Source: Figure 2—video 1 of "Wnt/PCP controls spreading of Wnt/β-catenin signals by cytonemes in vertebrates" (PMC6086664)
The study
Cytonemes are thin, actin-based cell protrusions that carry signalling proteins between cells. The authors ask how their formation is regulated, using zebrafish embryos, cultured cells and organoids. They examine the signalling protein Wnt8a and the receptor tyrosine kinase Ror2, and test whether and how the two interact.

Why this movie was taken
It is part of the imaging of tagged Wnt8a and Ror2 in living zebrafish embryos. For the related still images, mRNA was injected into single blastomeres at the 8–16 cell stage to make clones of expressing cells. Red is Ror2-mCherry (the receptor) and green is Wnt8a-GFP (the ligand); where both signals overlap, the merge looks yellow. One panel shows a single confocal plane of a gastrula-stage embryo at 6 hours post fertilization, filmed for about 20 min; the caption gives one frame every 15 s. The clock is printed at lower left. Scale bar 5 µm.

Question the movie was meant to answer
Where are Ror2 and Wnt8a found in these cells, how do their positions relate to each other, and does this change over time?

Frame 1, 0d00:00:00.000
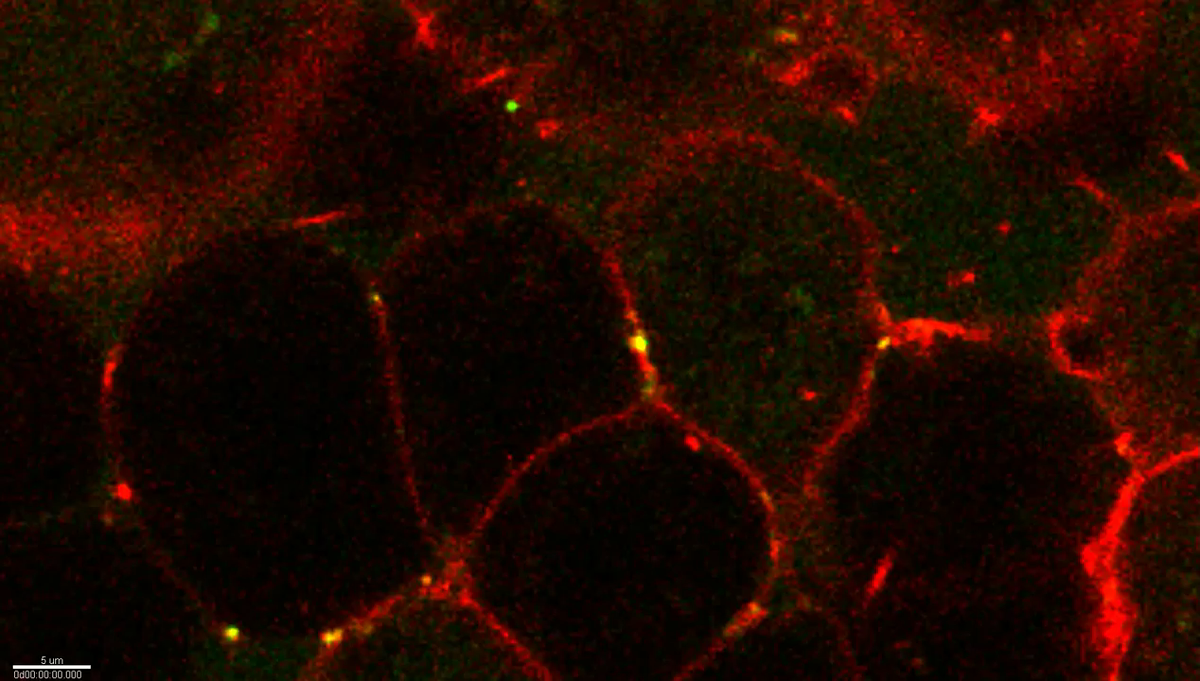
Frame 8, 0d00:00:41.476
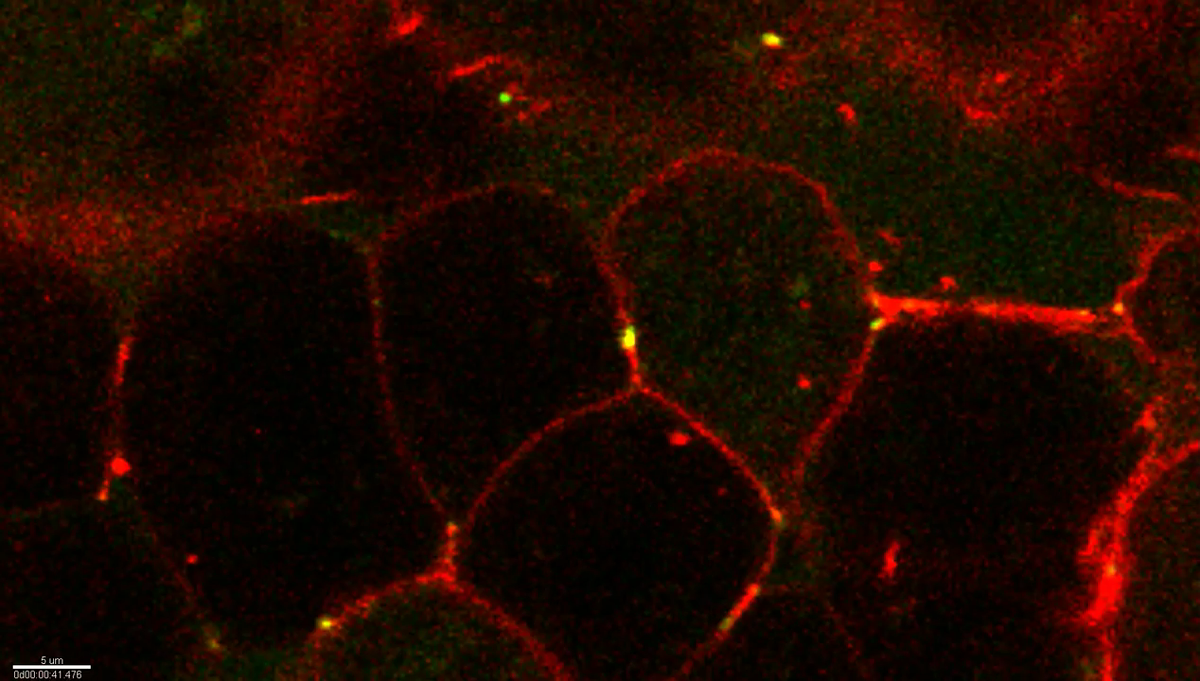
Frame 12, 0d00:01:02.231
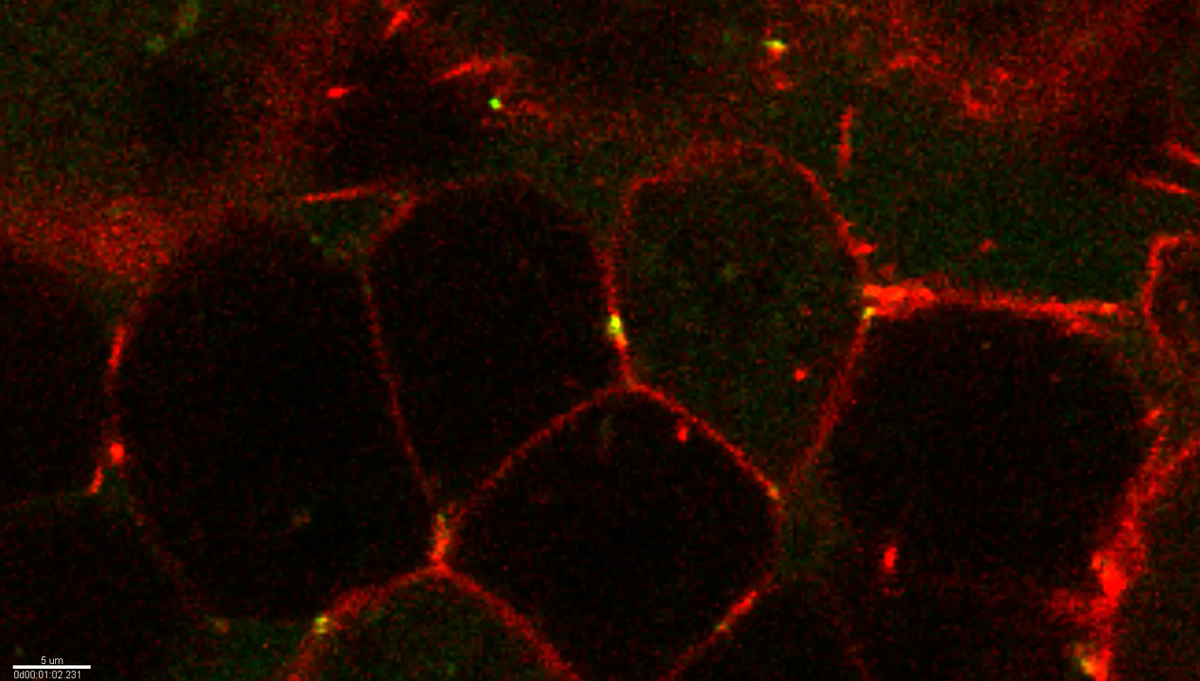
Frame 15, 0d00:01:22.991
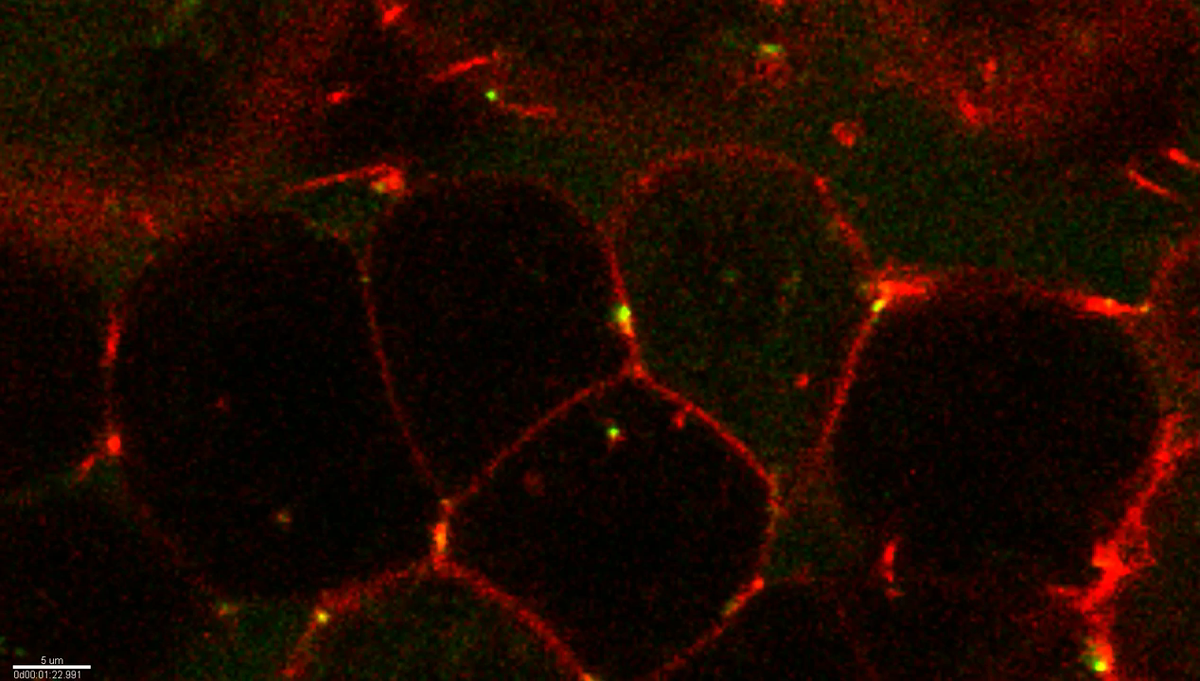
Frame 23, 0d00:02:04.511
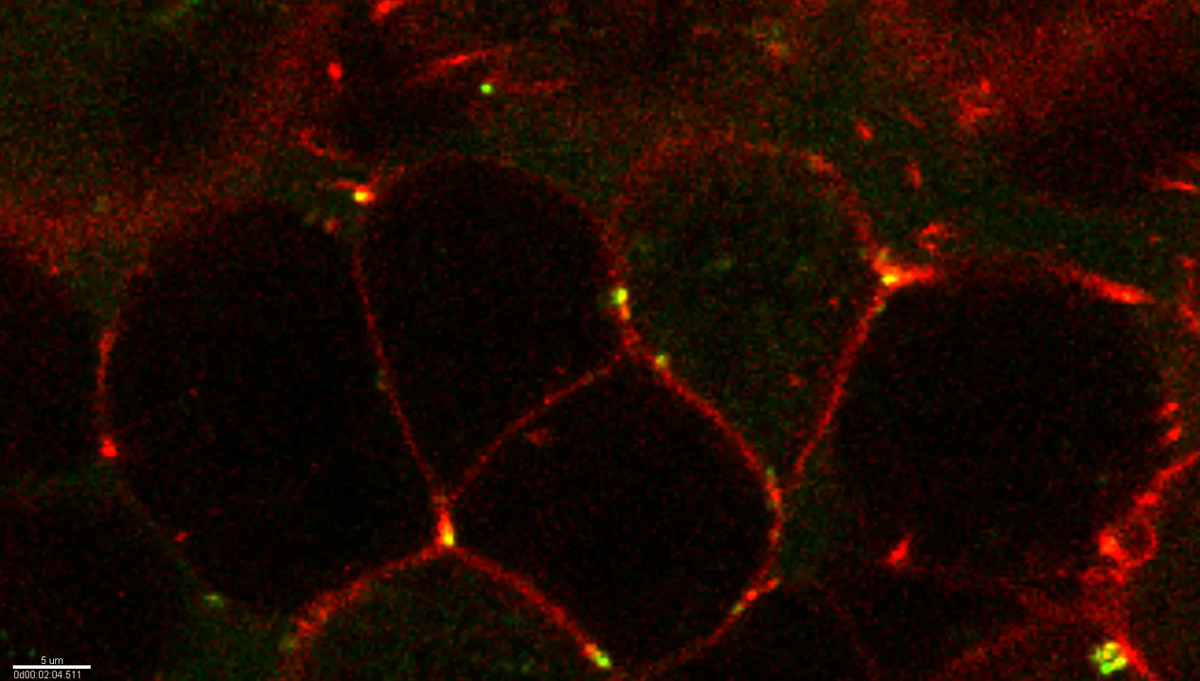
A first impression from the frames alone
A long-lived Ror2 patch is present first and gains Wnt8a late. Seen: Ror2 patches sit on this margin through most of the movie, and the lower one has little clear Wnt8a for about 13 min. Around 14:31 (frame 159) a distinct Wnt8a spot appears about 2 µm from the patch. It stays beside the patch or at the end of a short Ror2 rod through 17:58, and overlaps Ror2 more fully by 19:00 (frame 207). Inference: receptor accumulation came before ligand here, as expected if Ror2-rich membrane captures or recruits ligand rather than ligand seeding the receptor cluster. The initial offset could mean arrival on neighbouring membrane followed by approach. The notes do not follow this site.

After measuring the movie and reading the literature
Late Wnt spot: arrival or drift unresolved
At one place on one zebrafish embryo cell a receptor patch had no bright Wnt spot beside it for almost 14 minutes and then gained one, but the imaged slice was probably shifting through that cell and most other receptor patches gained none, so the movie does not show that the receptor captures Wnt.

What cannot be shown comes first. The claim needs depth (a z-stack series) and a Ror2 lacking its Wnt-binding domain filmed at such patches. Neither is available, and the one test of capture that could be run gave no significant support.

What is seen, at 1 patch in 1 cell. A compact Ror2 patch sits at a three-cell corner from the first image. Only diffuse haze and, very early, a weak companion spot are nearby until 13:50. Weak Wnt8a then appears at the end of the red rod, is bright by 14:31 and lasts to 19:00. Its distance from the strongest nearby Ror2 falls from 1.8-2.8 µm to about 0.5 µm. The reported sequence is thus right, with onset slightly earlier.

Why the order is unresolved. Other green puncta on the left part of this cell appear in 1 of 40 images before f150 and in 11 of 18 afterwards. The adjoining gap widens as the spot appears, the cell's interior signal changes while neighbours do not, and the patch is reshaped. The spot drops out for one image and returns. I infer a plane shift revealing an existing cluster, at about 55%. Several measurements oppose this. Interior red reached its plateau more than two minutes before the spot; the spot returned while interior red was low; neither marker follows spot brightness after onset; an earlier wide gap showed no spot; and the radial profiles were inconclusive. Real arrival stays open at about 35%.

Does Ror2 predict Wnt8a? 25 of 28 Wnt-poor compact Ror2 tracks never gained bright Wnt8a, and the two other gainers are not clean repeats. In a Z-projected movie, 2 of 171 such tracks were flagged, each for three images. Before 17 new Wnt8a spots, Ror2 ranked at mean percentile 0.60 of control membrane (p = 0.19), against 0.89 for the positive control. The sample could miss a modest preference.

Literature. The source describes Wnt8a first, then Ror2. The nearest paper opened, on Xenopus Wnt5A and ROR2, also favours ligand recruiting receptor. Pre-formed Wnt5b-Ror2 complexes are known. I found no report of late ligand gain at a followed Ror2 patch in the passages read, but this single case does not establish one.

Verdict. The in-plane sequence is real; receptor-before-ligand is unproven, and capture is untested as a cause. Low interest.

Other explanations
1. Real late arrival of Wnt8a beside the patch, any mechanism: about 35%. For: patch visible throughout, ramp nearly in place, later approach to about 0.5 µm, weak link of haze or interior red with spot brightness. Against: several sites on the cell change together; no path into the site is seen; dropout.
2. Specific capture by Ror2-rich membrane (first reader's inference; part of rival 1): about 8%. Against: 25 of 28 Wnt-poor compact Ror2 tracks never gained bright Wnt8a in 135 min of pooled track time (a variant smoothing gave 26 of 29). Of 3 flagged gainers, this is one; the others are a moving chain of spots and a protrusion-like piece. The upper patch on this margin reached only 54. Across 17 new Wnt8a spots, earlier Ror2 ranked at mean percentile 0.60 of control membrane, p = 0.19, with 6 of 17 at or above 0.80, against 0.89 for 19 established spots used as positive control. This site ranks 0.97, consistent with capture but n = 1.
3. The spot brought its own Ror2 and merged with the rod (overlaps with the above): about 10%. Red at the spot exceeds surround at f158 (97 vs 22), but its red/green ratio is often 0.4-0.6, low among bright spots (median 0.89); bleed-through or video colour subsampling could explain it.
4. Noise or repeated frames: excluded for the spot, which is bright in more than ten distinct images.

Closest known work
PMC4196911 (opened, passages read) is nearest: live Xenopus Wnt5A-EGFP/ROR2-mCherry co-clusters; Wnt5A clusters without added ROR2, ROR2 alone is homogeneous, and the authors favour ligand recruiting receptor. Same kind of imaging; different Wnt and animal; opposite proposed order. What would be new is a followed Ror2 patch gaining ligand late, which is seen once in one plane and not established.
PMC6086664 (source, opened): same proteins and tissue, Wnt8a described first.
PMC10764289 (opened, passages read): Wnt5b-Ror2 complexes form in the producer and are handed over on cytonemes; supports a pre-formed cluster as a rival.
PMC3888416 (opened, passages read): Wnt8a co-clusters with otherwise uniform Frizzled9b; authors mention possible capture into a receptor-ligand complex; no Ror2.
PMC5719454 (not opened; abstract opening only): Wnt8 accumulates with heparan sulfate clusters in Xenopus.

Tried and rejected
Noise and frame repetition. Onset test without motion correction (mean percentile 0.52, n = 46), which included spots already present, replaced by a check after a check failed to run. Radial profiles for a disc-to-ring passage: inconclusive. Red at the spot as proof of Ror2: not accepted. The two other flagged gainers as repeats: not accepted. Haze and interior red as a tight clock for the spot: failed after onset. Track census in Figure 5 video 1: failed, found nothing where spots are visible.

